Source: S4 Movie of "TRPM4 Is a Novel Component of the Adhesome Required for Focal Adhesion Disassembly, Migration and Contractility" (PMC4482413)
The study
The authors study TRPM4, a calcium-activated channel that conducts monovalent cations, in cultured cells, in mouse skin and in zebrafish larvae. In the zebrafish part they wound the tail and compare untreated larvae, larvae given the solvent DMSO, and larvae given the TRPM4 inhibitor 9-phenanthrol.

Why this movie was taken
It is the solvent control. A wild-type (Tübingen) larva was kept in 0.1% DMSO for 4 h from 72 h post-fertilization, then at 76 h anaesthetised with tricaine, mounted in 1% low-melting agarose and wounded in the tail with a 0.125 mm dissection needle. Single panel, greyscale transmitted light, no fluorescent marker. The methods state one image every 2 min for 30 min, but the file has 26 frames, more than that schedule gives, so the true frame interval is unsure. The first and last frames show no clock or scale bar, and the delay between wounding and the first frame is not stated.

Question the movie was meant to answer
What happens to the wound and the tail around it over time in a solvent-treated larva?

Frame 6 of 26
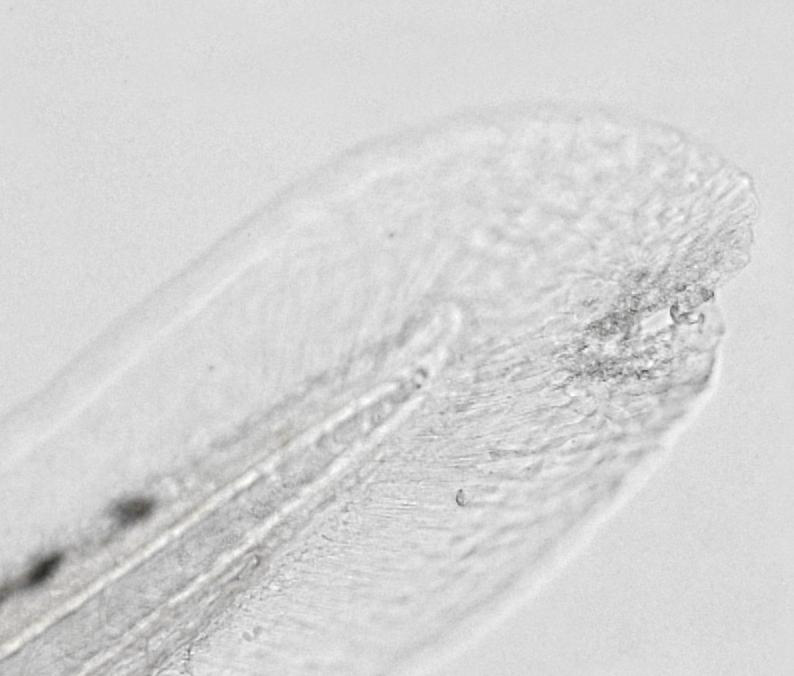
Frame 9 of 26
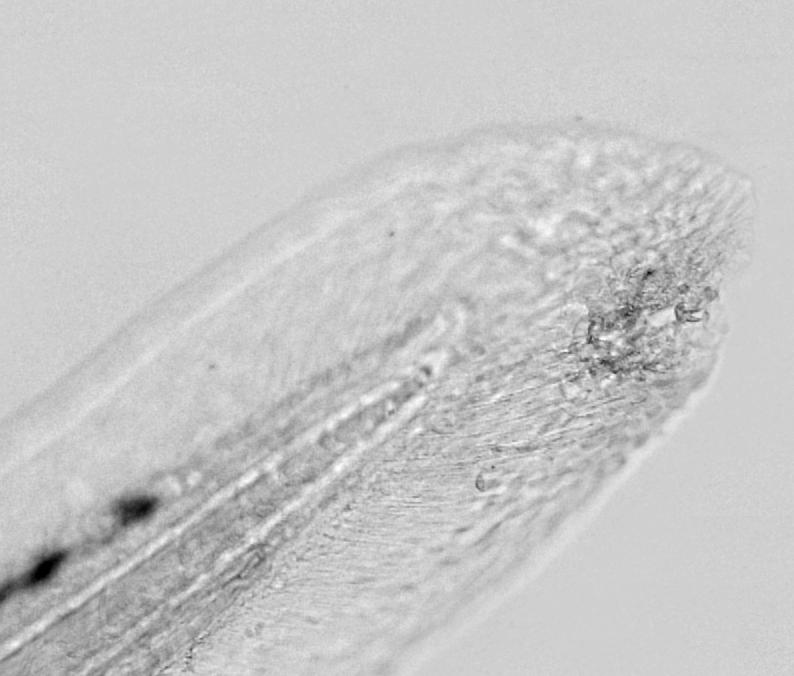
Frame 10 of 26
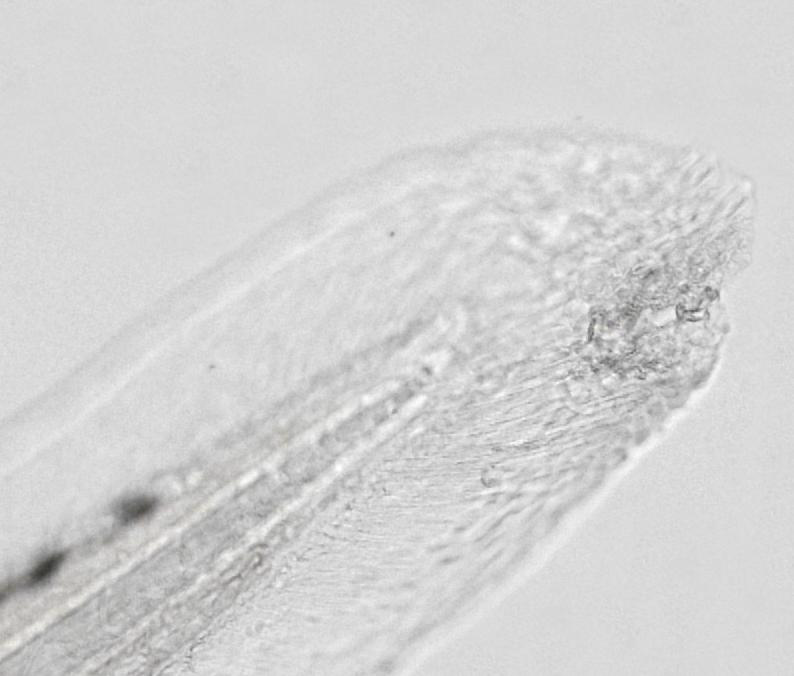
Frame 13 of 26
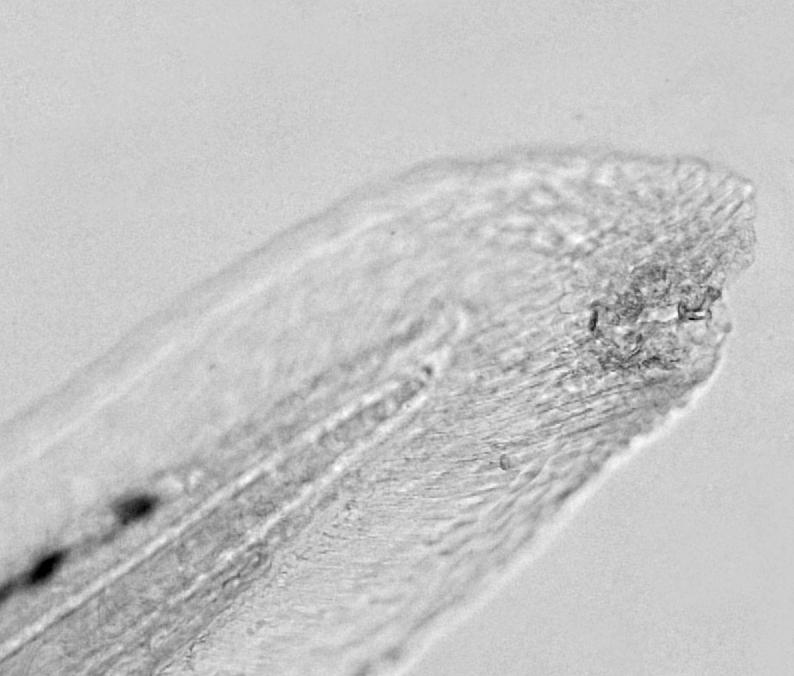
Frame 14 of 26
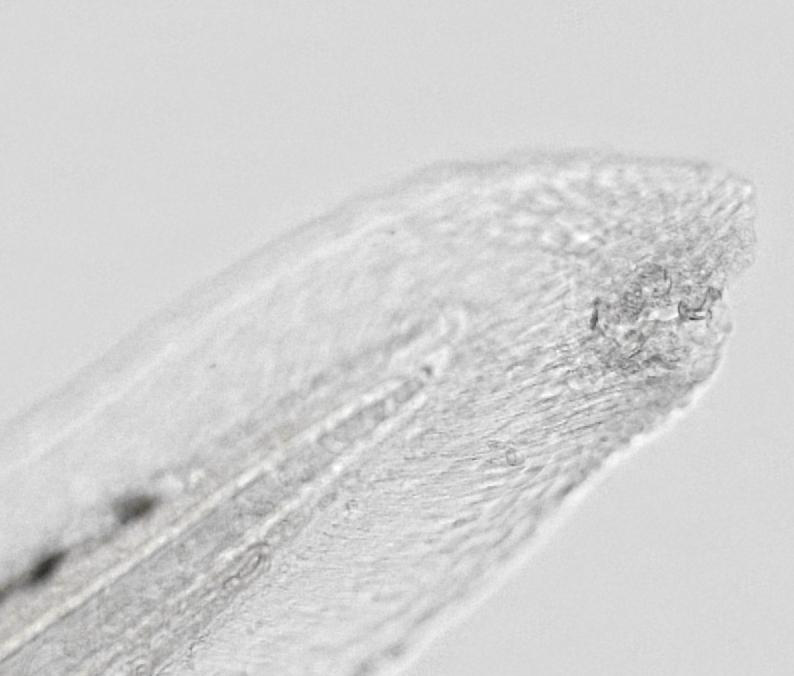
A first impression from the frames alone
Distant skin keeps flowing to the wound at a steady pace while the wound rim has almost stopped. Seen: the rounded body and the skin around it move wound-ward by similar steps from frame 6 to frame 14. Over the same frames the slit barely changes after frame 9, and the apex shifts far less than the body. Known: if a contracting rim simply reeled in an elastic sheet, movement should usually be largest near the rim and fade with distance. Inference: distant basal keratinocytes may crawl actively and pile up against a stalled or obstructed rim, so tissue supply and gap closure are uncoupled. Stiff actinotrichia transmitting the pull, or out-of-plane folding near the knot, could give a similar pattern.

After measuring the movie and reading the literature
Skin keeps streaming in after wound rim slows
After the tail wound of a zebrafish larva has almost closed, the surrounding fin keeps moving toward it, faster at a distance than at the rim, which fits a known outward-spreading wave of skin-cell migration but does not prove it.

What is untested comes first: without labels or inhibitors, these movies cannot show which layer moves or whether cells crawl.

The needle slit in this solvent-treated larva narrows early: its measured area falls from 2930 to 406 px by frame 4, although a narrow slit stays visible by eye. From frame 6 to 14 three rim marks move only 0.3-1.6 px per frame after axis correction, while one rounded body in the lower fin moves 7.5-7.8. Axis and dust drift are far smaller.

One body is weak evidence; it may be a leukocyte or debris. The regional flow is stronger. In the lower fin, wound-ward speed in frames 6-10 rises from 1.3 px per frame at 60 px from the wound centre to 6.5 at 180 px, then falls to 2.2 at 340 px. The maximum lies off the innermost bin in 6 of 6 measurable frame pairs, also with the body masked and for all measurable choices of centre and threshold. A synthetic flow that is fastest at the rim was recovered as such in 4 of 4 frames, so the method does not create the pattern.

Three measurements go against the reader. Texture beside the body moves at only 1.2-3.1 px per frame, and masking the body leaves no separate peak at its velocity. The off-rim maximum already exists before the rim stalls (4 of 4 pairs). The body starts slowly, and regional flow later declines, so 'steady' fits only part of the movie. The body does pass a slow dot, so structures slide past one another.

The untreated larva repeats the pattern in 7 of 7 measurable pairs of the same period, but in only 2 of 5 earlier ones across both fin sides. The 9-phenanthrol larva shows it in 1 of 4, and in 0 of 11 later. With one larva each, this is no drug effect.

The best account, inferred, is known biology: basal keratinocytes migrate in a wave spreading from the wound and pack around a blocked centre. Kennard and Theriot measured such a wave in labelled cells. A sheet simply reeled in by its rim fits poorly, but any flow converging on a blocked centre slows there, and folding near the knot or passive relaxation remain possible. Against the match, Fister and colleagues saw distal cells stay nearly still after transection.

The paper reports only closure percent and timing; Fig 7 and S3 Fig plot no flow. I call this a new case of a known kind. The deciding test is speed against distance in labelled basal and superficial cells with Arp2/3 or myosin II blocked.

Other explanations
1. Passive inflow of a tensioned or elastic sheet, including recoil into a jammed or folding knot (about 15%). The simplest form, fastest at the rim, is disfavoured: speed rises out to 180-220 px and the method recovers a rim-fastest flow when given one. Relaxation with a blocked centre is not excluded.
2. Stiff actinotrichia transmit the pull (about 8%). For: fibres bend and converge late. Against: the body passes a slow dot and slow fibre-like texture; motion along fibres is poorly measured.
3. The body is a leukocyte or loose debris, so it does not report skin (about 40% for the body; the regional flow stands with it masked). For: faster than nearby texture. Against: round, smooth straight path, slow start.
4. Out-of-plane folding near the knot foreshortens rim motion (about 10% as main cause). Cannot be excluded in one focal plane.
5. Drift, refocus or measurement artefact (about 2%). Axis and dust move far less; synthetic control passes 4 of 4.

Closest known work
Nearest, opened in passages: PMC7721437 (Kennard and Theriot 2020). Same: about 3 dpf, needle laceration of the tail fin, velocimetry by distance from wound; wave-like propagation of basal-cell speed away from the wound (about 40 um/min), lamellipodia, stopping by 15-20 min. It cites Gault et al. 2014 for basal migration with superficial purse-string contraction. Differs: labelled cells; very distant cells polarise but typically do not translocate. Left as new: direct rim-versus-distance comparison after closure and sliding past slow marks, neither stated in the passages I read; its kymograph figure was not viewed.
PMC11361710 (Fister et al. 2024), passages opened: Arp2/3-dependent basal-cell movement after burns, superficial cells inferred to be pulled; after transection distal cells stayed relatively stationary, which differs from this movie.
Gault et al. 2014: not opened; the id I tried from memory failed.
PMC3053312, abstract opening only: model in which crawling cells close wounds without purse strings.

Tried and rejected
Template steps of the body were noisy in refocused frames; centroids used instead. The first profile table had a poor axis correction in drifting S3 and was truncated for S5; redone. Upper-fin values were scattered in size, so only the off-rim count is reported, not a profile. A separate velocity peak around the body was sought and not found; with the body left in, the same test recovers (6,-4). Micrometre speeds dropped for lack of scale and interval. Robustness over centres and thresholds, body masking and a synthetic rim-fastest flow were added and did not overturn the off-rim maximum.

